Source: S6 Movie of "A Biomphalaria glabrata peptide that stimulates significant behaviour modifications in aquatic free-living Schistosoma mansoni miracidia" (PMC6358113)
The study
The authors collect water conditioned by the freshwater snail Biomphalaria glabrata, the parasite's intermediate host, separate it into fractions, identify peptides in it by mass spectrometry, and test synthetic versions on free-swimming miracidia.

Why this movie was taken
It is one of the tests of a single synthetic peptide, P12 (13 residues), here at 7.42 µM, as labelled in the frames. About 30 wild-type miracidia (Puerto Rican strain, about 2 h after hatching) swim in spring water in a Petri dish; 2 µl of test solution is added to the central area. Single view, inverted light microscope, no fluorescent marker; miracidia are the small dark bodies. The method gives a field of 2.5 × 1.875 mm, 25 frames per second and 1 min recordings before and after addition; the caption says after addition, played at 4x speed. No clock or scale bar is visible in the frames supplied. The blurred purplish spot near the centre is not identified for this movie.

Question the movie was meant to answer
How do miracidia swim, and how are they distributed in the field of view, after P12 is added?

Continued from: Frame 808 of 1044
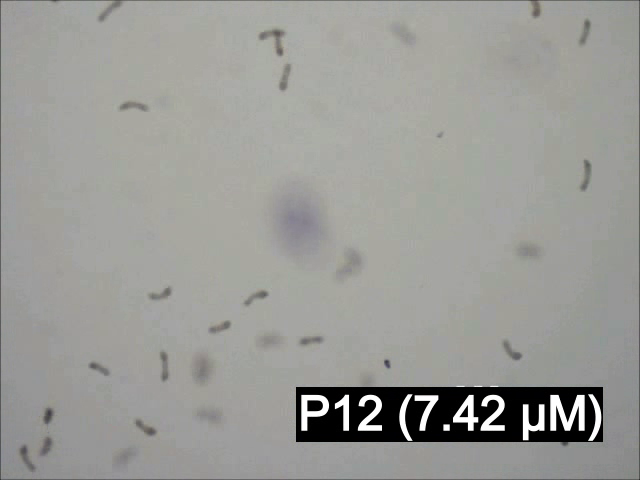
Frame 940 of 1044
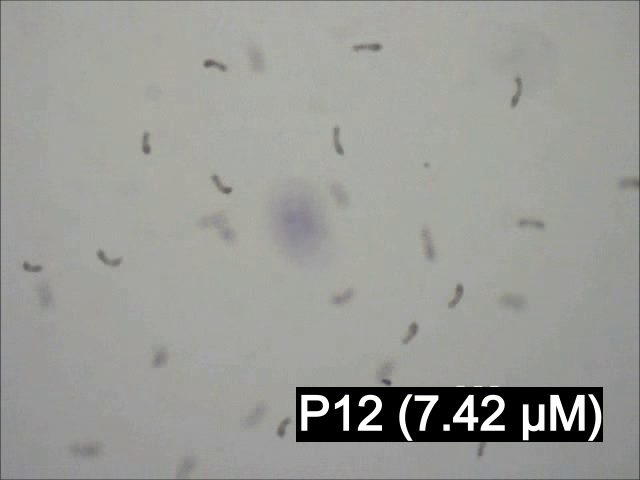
The miracidia are still held in the dosed area about two minutes of real time after P12 was added, with roughly 23 to 30 sharp and blurred bodies in each view over about 21 s. The debris and small speck drift only about 0.1 mm, so the larvae's changing positions come from ciliary swimming. Most of it is looping: many larvae turn in circles about 0.2 to 0.3 mm across, and those followed for a few seconds end only about 0.3 mm from where they began. A few instead move along open curves or nearly straight, slowly, before turning again, so larvae are not locked in one place. Many bodies remain curved or hooked, which fits body-wall muscles repeatedly turning them back.

Their dense side beside the spot weakens but does not vanish by the end. That argues against a sharp, fixed peptide patch: mixing and diffusion may have smoothed it (a peptide this small should diffuse a few hundred micrometres in two minutes), or the crowding was a chance effect of moving larvae.

About three larvae form a tangle that is gone within 3 to 4 s, so contact stays brief and they do not stick. Larvae cross the blurred spot without gathering there, so it is not their target.

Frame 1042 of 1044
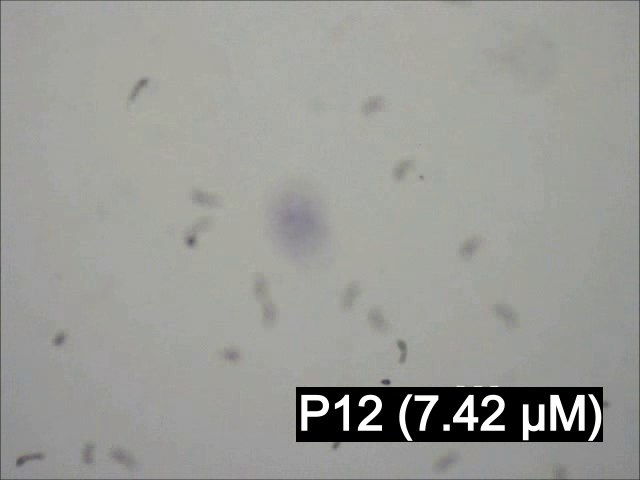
The miracidia are still held in the dosed area as the movie ends, about 2.3 minutes of real time after P12 was added if playback is exactly 4x. Roughly 20 to 26 bodies are visible in most views over these last 16 s. Slightly fewer can be made out in the last few seconds, when more are blurred and harder to detect, so there is no clear loss and the larvae have probably not adapted to the peptide or tired. The debris stays put and the speck drifts only about 0.05 mm, while larvae still loop in circles about 0.25 mm across, in focus and at other depths.

By the last view most larvae are blurred, although the debris remains sharp, so they have changed depth rather than the focus changing. Blurred bodies now clearly outnumber sharp ones, making reflections an unlikely explanation for most of them. A few show one dark, round end with a faint trailing body, as expected for a larva tilted up or down.

Small groups beside the spot and near the margin disperse within seconds. Overall, the dosed larvae are retained by slow, looping swimming; that P12 is the cause remains an inference within this movie, which has no control addition.

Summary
Miracidia swim by beating cilia and steer by bending their muscular bodies. In other work, snail-conditioned water slows them, makes them turn more and keeps them longer in view [PMC9589101]. Before dosing (frames 1–157, about 25 s of real time), single, straight larvae crossed the central field at about 2.2 mm/s and left. A pipette worked over the dish around frames 153–179; the water first moved between frames 175 and 179, so release of P12 is inferred there. The first larva entered within 2 s, about a dozen were present roughly 20 s later (frame 313), 13–18 by about 60 s, and 15–19 when the dish was moved at about 75 s. They had changed how they swam: bodies bent through about 50 degrees instead of under 10, advance was slow, and many looped in circles about 0.2–0.3 mm across. For some 23 s the view passed over outer water, where the few clear larvae were straight. On return (frame 805, about 100 s) the group had grown to as many as about 29 sharp and blurred bodies, and roughly 20 or more remained, still looping, to the end (about 2.3 min).

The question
After P12 is added, miracidia accumulate and stay in the dosed area without converging on one point. The field averages 0.2 larvae per view before dosing, about a dozen by frame 313 and most of the 30 from 805 to 1042, while outer water holds none to three (641–791). Swimming is also largely answered: fast straight crossings give way to slow, strongly curved paths and tight circles (from about frame 245), and one larva stayed within about 0.3 mm for some 9 s (321–377). The true speed along a circle is not resolved, because a larva may go round once or more between views. This movie has no control addition. In the same study's movies, a drop of conditioned water from the snails *Theba pisana* or *Oncomelania quadrasi* was followed by an almost empty field over the next 20 s or so, and 74.2 nM P12 by only about three, less bent larvae per view, which favours P12 over the disturbance of dosing. Larval numbers in those views are not matched, and a plain-water addition is not among the movies examined. Overall: mostly answered for swimming and distribution; cause supported but not proved.

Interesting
1. Individual larvae circle on the spot, about two body lengths across, each with its own centre. Retention may therefore come from a sustained one-sided muscle bend that turns search into local looping, not from homing. Confidence is high for the circles and moderate for the cause. Full-rate tracking with body curvature would test it and give the speed along the loop.

2. The occupied zone seemed to have a fairly abrupt outer edge as the dish was moved away (around frame 639) and back (around frame 793), with bent larvae inside and straight ones outside. Larvae may switch behaviour when the peptide crosses a threshold. Confidence is low to moderate, from two brief passes. Tracking larvae across a gradient of P12 mixed with a tracer dye would test it.

3. The group persisted and grew while the dish was moved under the lens, and the other snails' water drew no crowd in the same study's movies. Miracidia are known to respond to light [PMC5080760], so this weakens attraction to the lamp as the explanation. Confidence is moderate, since the lit area may exceed the field. Repeating under dim red light, with water and scrambled-peptide controls, would test it.

